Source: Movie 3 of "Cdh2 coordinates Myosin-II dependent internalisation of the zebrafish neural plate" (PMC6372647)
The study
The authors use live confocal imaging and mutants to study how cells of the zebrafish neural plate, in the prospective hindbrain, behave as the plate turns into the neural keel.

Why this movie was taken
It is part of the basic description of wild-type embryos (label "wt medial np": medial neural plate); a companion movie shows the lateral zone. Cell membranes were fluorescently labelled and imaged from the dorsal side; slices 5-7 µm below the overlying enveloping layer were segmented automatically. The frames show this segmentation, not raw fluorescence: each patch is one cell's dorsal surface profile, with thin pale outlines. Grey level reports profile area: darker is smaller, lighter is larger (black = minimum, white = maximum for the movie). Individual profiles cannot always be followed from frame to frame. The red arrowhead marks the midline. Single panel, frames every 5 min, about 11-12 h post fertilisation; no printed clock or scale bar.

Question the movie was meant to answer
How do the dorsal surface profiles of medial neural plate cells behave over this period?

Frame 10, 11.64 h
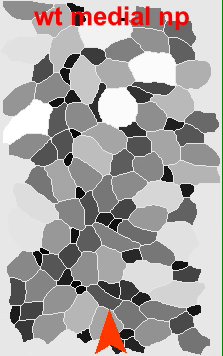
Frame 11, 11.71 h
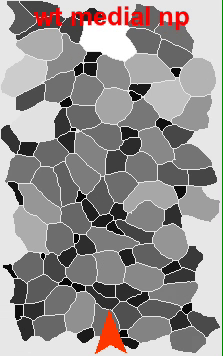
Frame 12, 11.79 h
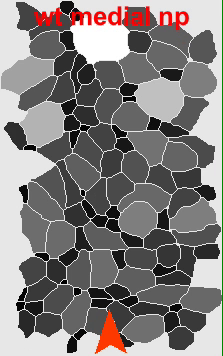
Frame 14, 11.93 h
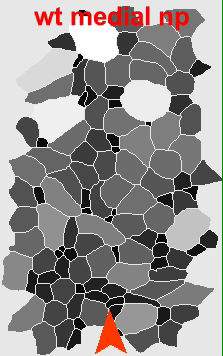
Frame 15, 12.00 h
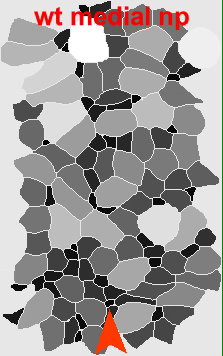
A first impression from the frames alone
A whole file of small cells is lost and large flank cells close onto medial cells. Seen in frames: several adjoining small profiles form a file at 11.79-11.86 h, most are gone by 11.93 h, and broad neighbours meet without a gap. Inference: removing cells from the surface could itself narrow the plate, in addition to sideways rearrangement. Pushing by flank cells is the rival cause, because both would give the same new contacts.

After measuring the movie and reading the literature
Shrinking midline cells vanish as flank cells arrive
In one place in one zebrafish embryo, three of five neighbouring small cell profiles beside the midline left the imaged surface within five minutes while a large cell already moving in from the side took their place; which caused which cannot be read, and the link between cell loss and surface shrinkage is already published.

As the zebrafish neural plate sinks to form the keel, midline cells shrink their dorsal faces and go under while side cells move in. The first reader saw a whole row of small cells vanish and a broad flank cell close onto cells across the midline, and proposed that removing surface cells could itself narrow the plate. That cause cannot be tested here: there is no depth view, no raw membrane signal, no perturbation, and frames are five minutes apart.

The event is partly real. Three of five adjoining profiles go between frames 13 and 14, and the flank cell then touches a medial cell. The three had shrunk for 15 minutes beforehand, from a combined 1628 to 432 pixels, by my linking. That makes a one-frame segmentation failure unlikely, though a neighbour's gain of about 320 pixels in the same interval leaves a partial merge possible. The file is not wholly lost: two members remain, and small profiles again stand at the contact in frame 15. Grey is rescaled each frame, so darkness alone misleads.

The flank cell mostly travels as a body. It was moving while the file was still large, slows as the file goes, and meets a cell edge coming from the other side. Shrinkage and advance overlap in every interval measured. Two neighbours are larger afterwards but had shrunk just before, so they do not show a clean filling of vacated surface.

The counts do not support coordinated loss. Of 17 clusters of small profiles, none lost every member in the next frame and four lost a majority, where about two are expected. Clustered profiles are lost at the general rate, 16 of 67 against 63 of 248, by a matcher that reads nearly the same backwards. Small profiles touch one another less than a rough expectation. The lateral wild-type movie has no such clusters and the cdh2 mutant has scattered ones, but events were not tracked in either. There is one wild-type medial movie only.

The source paper describes a conveyor belt in which lateral cells replace internalised ones. Its Fig 2c appears to show this file without comment, and it says that cells internalise one by one. The same group's 2025 paper (PMC12509490) reports that surface area reduction correlates with internalisation, and names drawing-in and squeezing as unresolved causes. What is left is one local instance of neighbours lost together, which chance can explain. Fast 3D imaging with flank cells held back would decide the order.

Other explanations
The percentages are judgements and are not exclusive.
1. Flank cells push or crawl in and squeeze the file (about 40% as a contributor). For: steady flank motion before the loss; medially polarised protrusions reported in PMC12509490. Against: the medial cell's edge also moves about 11 px the other way, flank area grows only about 10% over frames 12-14, and the flank slows at the loss. Not separable at 5 min.
2. Focus or tissue curvature takes profiles out of the slice (about 15%). For: single slice, no depth data, turnover similar in reversed time (25% v 27%). Against: smooth decline in three adjoining lineages while neighbours stay outlined.
3. Segmentation merges small profiles into a neighbour (about 10%). For: automatic segmentation, raw frames not supplied; the wedge-shaped neighbour gains about 320 px in the very interval in which 549 px of small profile is lost. Against: the flank cell gains only 45 px then, and areas had been falling beforehand.
4. The profiles slid elsewhere on the surface or were mislinked by eye (about 10%). Against: apart from the persisting anterior pair, no matching small group lies nearby in frame 14.

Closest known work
NEAREST: PMC12509490 (opened), same group, tissue and stage. Same: cohort area falls about 17% while about 30% of cells internalise; area reduction correlates with internalisation events (r2 0.715, 3 embryos); 41 of 53 neighbour pairs stay together; no AP elongation. Its discussion names both causes considered here (the shrinking cell draws neighbours together, or neighbours purse-string and squeeze it below) and leaves them open. Different: it says that cells internalise individually. Left as new: only one local instance in which 3 of 5 adjoining profiles go in one 5-min step, compatible with chance.
PMC7846805 (opened): clusters of medial forebrain cells progressively reduce their surface while lateral cells do not. Different: forebrain hinge point, no flank-contact event.
PMC10659374 (opened): midline apical constriction with myosin, neural-fold fusion; no such event in the passages read.
PMC6372647 (opened): the source.
PMC13121753 (abstract only): quail junctional neural tube, convergence plus medial ingression.

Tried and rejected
Grey level as an area measure: rejected, rescaled per frame. Whole-field registration: weak (NCC 0.29-0.39), so local windows were used (0.24-0.63); the left windows move right by 5-7 px and the right windows left by 2-7 px over frames 12-14, i.e. convergence. Automatic persistence matcher: nearly time-symmetric (25% v 27%), not used to claim directional loss. Coordinated loss within clusters: 16 of 67 against 63 of 248 overall, no excess (hand sum). Clustering of small profiles: below the degree null in Movies 3 and 8. Slight AP bias of small-small pairs (0.59 v 0.47, n=56) also occurs in cdh2/pac (0.51 v 0.40), so it was not pursued. First watershed areas for the flank cell in frames 11 and 14 had merged with the background and were replaced by a check. Not run: event tracking in Movies 4 and 8; independent relinking of the three lineages.

